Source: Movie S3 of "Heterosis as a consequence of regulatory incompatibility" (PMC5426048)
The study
The authors mate haploid Saccharomyces cerevisiae (4741, HO::KanR) with haploid Saccharomyces paradoxus (CBS432, HO::NatR) to make an inter-specific hybrid, and compare its growth, cell cycle, respiration and gene dosage sensitivity with those of the two parent species as diploids.

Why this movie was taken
It is the hybrid's part of a set of three live-cell movies, with one for each parent, used to look at growth and cell-cycle timing. Log-phase cells grown in SD medium were seeded at low density on a slab of SD with 2% low-melt agarose and kept at 30 °C. Single panel; the image looks like transmitted light, and no fluorescent marker is mentioned for this movie. One image every 5 min, 60 frames; the printed clock (hours:minutes:seconds) runs from 00:00:00 to 04:55:00. No scale bar is visible in the frames seen, and the pixel size is not stated.

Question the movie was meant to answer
How do hybrid cells bud and divide over successive generations, and how does the timing of division in mother and daughter cells compare?

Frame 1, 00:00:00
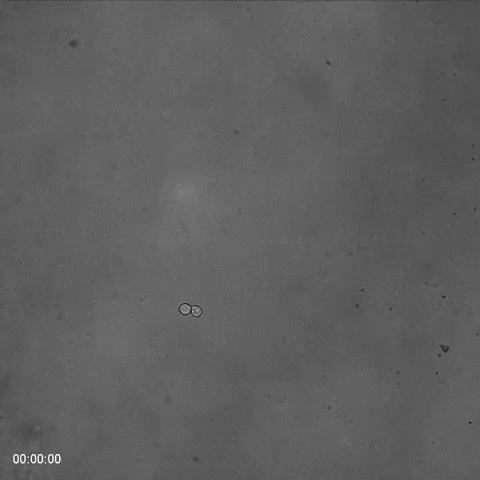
The organism here is a hybrid budding yeast, each nucleus carrying one S. cerevisiae and one S. paradoxus genome, so proteins from two species must run a single cell cycle. In budding yeasts generally, a G1 cell commits to division at Start, once growth and G1 cyclin-Cdk activity relieve Whi5 repression. It then polarizes through Cdc42, directs secretion into a bud, sends one nucleus into it and closes the neck with a septum that chitinase and glucanases later cut. Daughters are usually born smaller and spend longer in G1, so mothers tend to rebud first. The movie will test whether the hybrid keeps this asymmetry and how fast it cycles in glucose medium at 30 °C.

The population starts as a single pair of round cells joined at a narrow contact, one perhaps slightly larger, neither with a visible bud. They are probably a mother and daughter at the end of a cycle, but without a nuclear or septum marker I cannot tell a late large-budded cell from two newly divided G1 cells still held by their walls. Their near-equal size also leaves it uncertain which is the mother. Refractile structure inside each is probably vacuole and other organelles.

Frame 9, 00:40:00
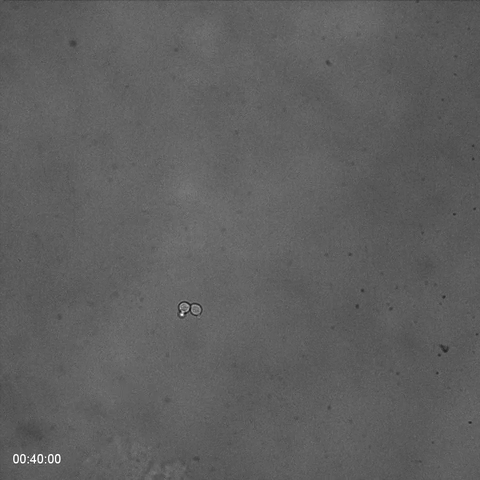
The left cell has passed Start and is building a bud, while its partner still has no clear one. A small bright protrusion appears on its lower flank by about 00:25, is distinct by 00:35 and is larger by 00:40. The cell body hardly changes meanwhile, as expected once Cdc42-polarized actin cables steer secretory vesicles into the bud. Bud emergence usually accompanies S phase, though DNA replication cannot be seen here. The bud's brightness probably reflects its small, slightly out-of-focus refractile body, so its size is only approximate.

This makes it likely that the starting pair had already completed nuclear division, or was just doing so, because a cell normally rebuds only after mitotic exit. The left cell is therefore probably the mother and its unbudded neighbour a daughter still in G1, but order alone does not prove parentage. A faint speck at the neighbour's lower edge could be an incipient bud; later growth would settle that.

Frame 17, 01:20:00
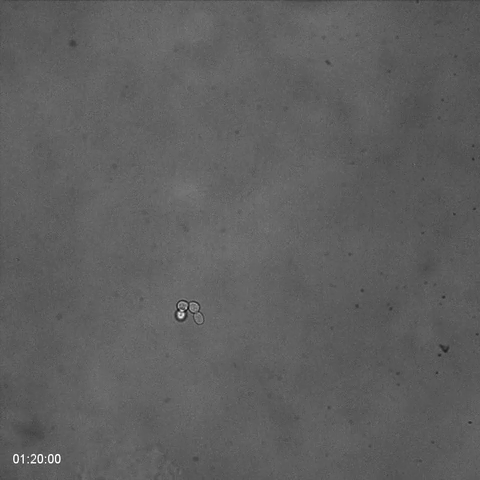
Both cells are now in the budded part of the cycle, and growth goes almost entirely into the buds while the two older bodies barely change. The right cell's faint speck was indeed an incipient bud: it is a pale outgrowth by about 00:55-01:00, clear by 01:05 and nearly as long as its parent by 01:20. Its oval shape fits a period of tip-directed secretion before growth spreads over the whole bud surface. The left cell's bud also enlarges steadily, but it lies out of focus, so its size cannot be compared fairly.

The earlier picture of a daughter lingering in G1 now looks weak, because the two buds appeared perhaps only 15 minutes apart. If the pair is mother and daughter, the daughter was probably born close to the size needed for Start, as its near-equal size suggests. Both cells are probably in G2 or mitosis, but nuclear division and cytokinesis cannot be seen, so the four bodies are not yet four proven cells.

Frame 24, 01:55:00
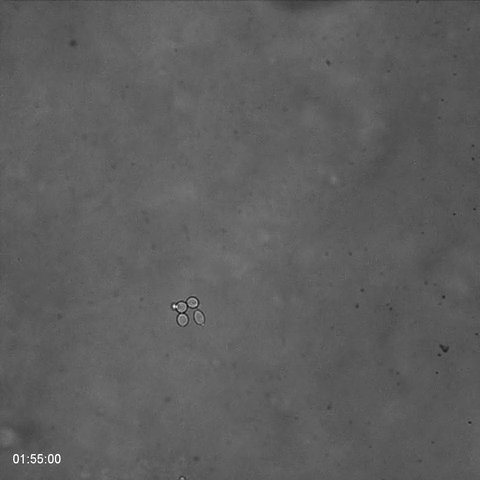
The left cell has begun a second cycle. It opens a new bud on the side facing away from its partner, first hinted at about 01:40, clear by 01:45 and larger by 01:55. Its previous bud appeared near 00:25, so its bud-to-bud interval is about 75-80 minutes. Rebudding implies that mitotic exit lowered mitotic Cdk activity and let the cell pass Start again, so the first bud is probably now an independent daughter, although both still touch. That daughter has settled into focus as an oval body, confirming that its earlier brightness was optical.

The right cell has no clear new bud, but it has shifted away from its elongated daughter, and their contact has loosened. This fits septum digestion, though cytokinesis itself is not seen. Faint specks at the far tips of both daughters could be incipient buds, since diploid daughters usually first bud opposite the birth scar. If they grow, the daughters' G1 delay would be very short.

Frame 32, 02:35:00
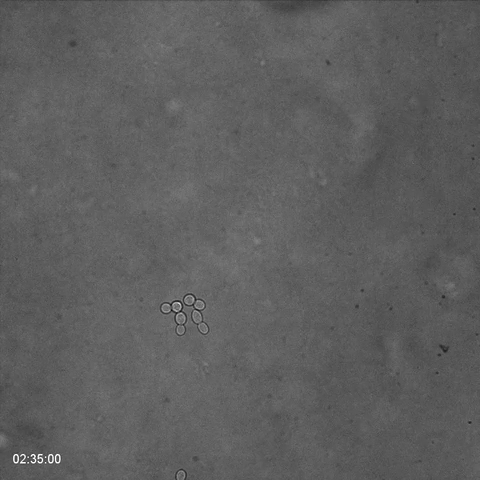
All four cells have now budded again, so the lineage has gone from four bodies to eight in one nearly synchronous round. The faint specks on the two daughters were real buds: they grow from the far tips, the right daughter's clear by 02:00 and the left daughter's by 02:05, and both are sizeable ovals by 02:35. Both daughters bud opposite their birth ends, as expected of the bipolar pattern in a/α diploids [PMC3577668], here in a hybrid presumably carrying both mating-type alleles.

The right mother buds beside its first daughter, faintly at 02:00 and clearly by 02:05, giving a bud-to-bud interval of about 80 minutes from its first speck, close to the left mother's. Its daughter started some 5-10 minutes earlier, whereas the left daughter trailed its mother by about 20 minutes. The mother-daughter delay is thus small or even reversed here, probably because these daughters separated near the size needed for Start: both already look as large as their mothers or slightly larger. Older bodies change little as the buds grow, but nuclear division remains unseen, so eight bodies need not be eight cells.

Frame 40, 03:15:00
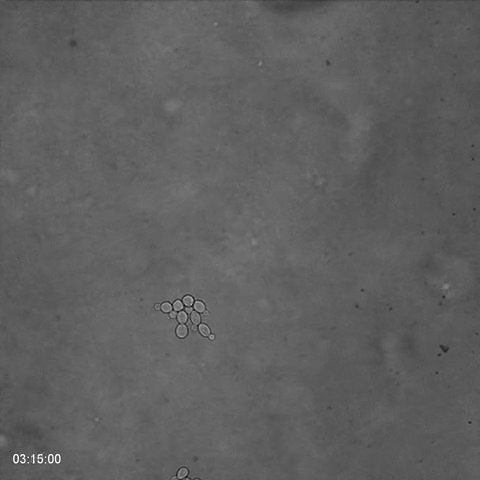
The lineage has passed from bud growth into another round of Start. Until about 02:50 growth goes mainly into the second-round buds, then six small new buds appear, the first hint at 02:55 on the outermost left cell and most detectable by 03:00-03:10. Three of the youngest cells bud from their free ends or outer flanks, so they have probably completed mitosis and become independent daughters.

These young cells do not wait for the older ones. The left mother's youngest daughter (02:55) and the right mother's (03:00) show buds 5-10 minutes before any appears beside their mothers (03:05-03:10), and the lower-right daughter and its parent bud together at 03:00. Each of the three has by then reached about its parent's size, so size-dependent Start would give them little reason to linger in G1. The right mother's next bud, if the one beneath it is its own, comes about 65-70 minutes after its last. The bud between the left mother and its first daughter could belong to either, and the other of those two has none visible.

The lower-left daughter, already as large as its parent, also shows no clear bud. Either it separated later, its bud is hidden, or size alone does not set its Start.

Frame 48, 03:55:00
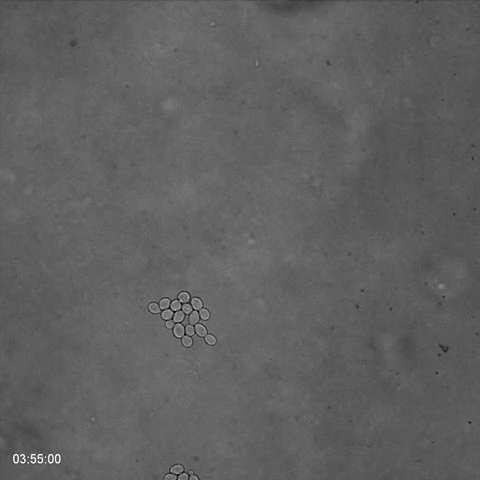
The lineage is in the bud-growth part of its third round, with secretion feeding the buds while the older bodies change little. The six earlier buds swell steadily and by 03:55 most approach their parents' size, filling the gaps as the cells pack into a tight sheet. None of these buds shows a clear bud of its own yet, so most are probably in G2 or mitosis.

The lower-left daughter did pass Start, only later: it buds from its free end, faintly at 03:25 and clearly by 03:30, some 20-25 minutes after the lower-right daughter. It had kept enlarging until then, to about a fifth larger than its parent, so small size does not explain the wait. An eighth bud appears at 03:35-03:40 on the colony's left flank, next to the neck between this daughter and its parent, the left mother's first daughter. By elimination it is probably that parent's, which would give it a bud-to-bud interval of about 95-100 minutes.

If so, mother and daughter of this one pair are both late, with the daughter first. A slow mitotic exit in the cycle they shared would explain that most simply, though two long G1 phases remain possible. There are now sixteen bodies, as expected if all eight older cells have budded once. Synchrony is loosening, but doubling continues.

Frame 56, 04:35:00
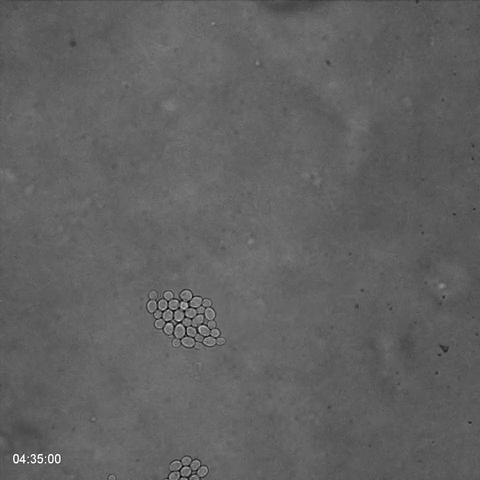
The lineage passes Start for a fourth time and almost doubles again, from sixteen bodies to about thirty. A bright point between the uppermost cell and its neighbour from about 04:00 grows into a rounded bud, and at 04:05-04:10 others appear at the lower-right pair, the right flank and the far-left cell. More follow around the colony by 04:15-04:20, and by 04:35 most are small ovals. Rebudding implies that most third-round cells have probably exited mitosis, although septation is unseen.

The lower-right daughter and its own daughter bud nearly together, one at their junction at about 04:05 and the other at its free tip at about 04:10, again giving little mother-daughter delay. That is about 65 minutes after the mother's previous bud. Her daughter swings sideways at the same time, as expected once a cut septum leaves cells loosely attached.

The late lower-left daughter and its own daughter also have buds beside them by 04:15, only about 50 minutes after the former's last, so its lag has largely been made up if these buds are theirs. The other late bud, on the left flank, lags still: as a new cell it shows only a faint bud at about 04:30. A second microcolony at the field's edge also expands, so growth is not peculiar to this lineage.

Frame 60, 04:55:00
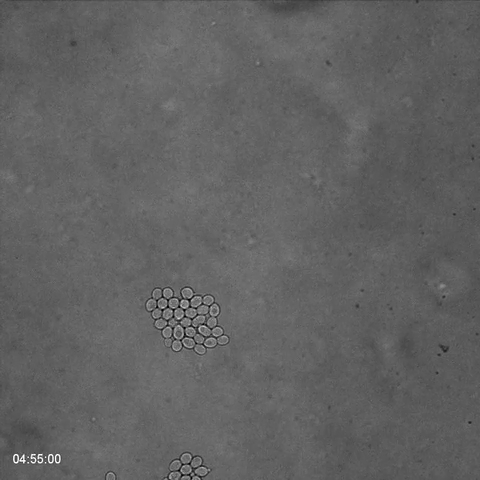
The colony is in the bud-growth part of its fourth round, with growth directed mainly into the young buds while older cells change little. The buds at the upper left corner, right flank and lower edge swell, many approaching their parents' size by 04:55. No clear fifth-round bud appears in this lineage, and a speck on the uppermost cell in the last frame alone is too brief to call. Most cells are therefore probably in S phase, G2 or mitosis.

One late branch still lags: the cell that arose as the late left-flank bud carries a bud that is faint at 04:35-04:40 and remains small at 04:55, while another small one fills the interior gap beside its probable mother. Both members of that late pair have thus rebudded, and again close together. Variable cycle length probably spreads the branches, though crowding hides some parents.

About 32 bodies are now present, as expected if the original two cells doubled four times, but many are still buds rather than proven cells. Successive rounds began roughly 65-75 minutes apart, while individual intervals probably spread from about 50 to 100. The traceable pairs mostly show short or no mother-daughter delay; whether this differs from the parent species needs their movies.

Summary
Each hybrid cell runs one cell cycle on two species' genomes. It passes Start in G1, polarizes, directs growth into a bud and separates from it before budding again. Two joined, unbudded cells founded the colony. The first bud appeared near 00:25 and the partner's by 00:55-01:00 from a speck seen at 00:40, making four bodies by 01:20. Rebudding began around 01:40, and the first daughters budded from their far tips, giving eight bodies by 02:35. A third round began at 02:55-03:10, with one mother-daughter pair joining only at 03:25-03:40, for sixteen bodies by 03:55. The fourth began around 04:00-04:10 and left about 32 bodies, many still buds, at 04:55. Throughout, buds took most of the visible growth while older bodies changed little. Onsets were roughly 65-75 minutes apart, with synchrony gradually loosening. Nuclear division and septation were never visible; rebudding is the indirect evidence that earlier cycles finished.

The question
Partly answered. Hybrid cells bud repeatedly through four rounds, and mothers and daughters both keep cycling (00:00, 01:20, 02:35, 03:55, 04:55). The founders first rebudded after about 75-80 minutes; later intervals probably ranged from about 50 to 100. Daughters rarely lagged. The left first daughter trailed its mother by about 20 minutes (01:40-02:05), but the right one budded 5-10 minutes before its mother (near 02:00). In the third round the four youngest cells budded with or slightly before their probable mothers (02:55-03:40), and the lower-right pair was again nearly together at 04:05-04:10. Daughters had by then reached their mothers' size. This is bud timing, not division timing, from few cells, and some parentage rests on elimination.

This movie alone cannot show whether the hybrid differs from its parents. In the study's companion movies, also started from two bodies, about 12 (S. cerevisiae) and 15 (S. paradoxus) were present at 04:55. The S. cerevisiae mother rebudded near 00:55 and its smaller daughter budded only near 02:00, while the first S. paradoxus pair budded within about 10 minutes of each other. One starting pair per strain, and an S. cerevisiae mother that then stopped budding, make this suggestive only.

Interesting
1. One branch was late as a pair: the lower-left daughter, larger than its parent, budded at 03:25 and its parent probably at 03:35-03:40. A delayed mitotic exit in their shared cycle fits better than small size, but two long G1 phases are possible. The lag is clear, its cause unknown. Whi5 and septin or Myo1 reporters would separate late cytokinesis from long G1.

2. The first daughters budded opposite their birth ends (02:35), and several later cells used free ends. This fits bipolar a/α budding, which in S. cerevisiae needs the distal tag Bud8 [PMC3577668], and suggests the two species' landmark proteins work together. I am confident for the first daughters, less so once cells crowd. Bud-scar staining, and Bud8 or Bud9 tagged from each species, could test it.

3. Daughters seem to escape the usual wait in G1. In S. cerevisiae, small birth size and Ace2/Ash1 control of CLN3 both delay daughters, even at equal size [PMC2756959]. The hybrid's buds reach their mothers' size before rebudding, which could remove the size part; weaker daughter-specific control is a further guess. Confidence is moderate for the timing, low for the cause. Whi5 exit timed from cytokinesis in many mother-daughter pairs, with and without ACE2, would test it.

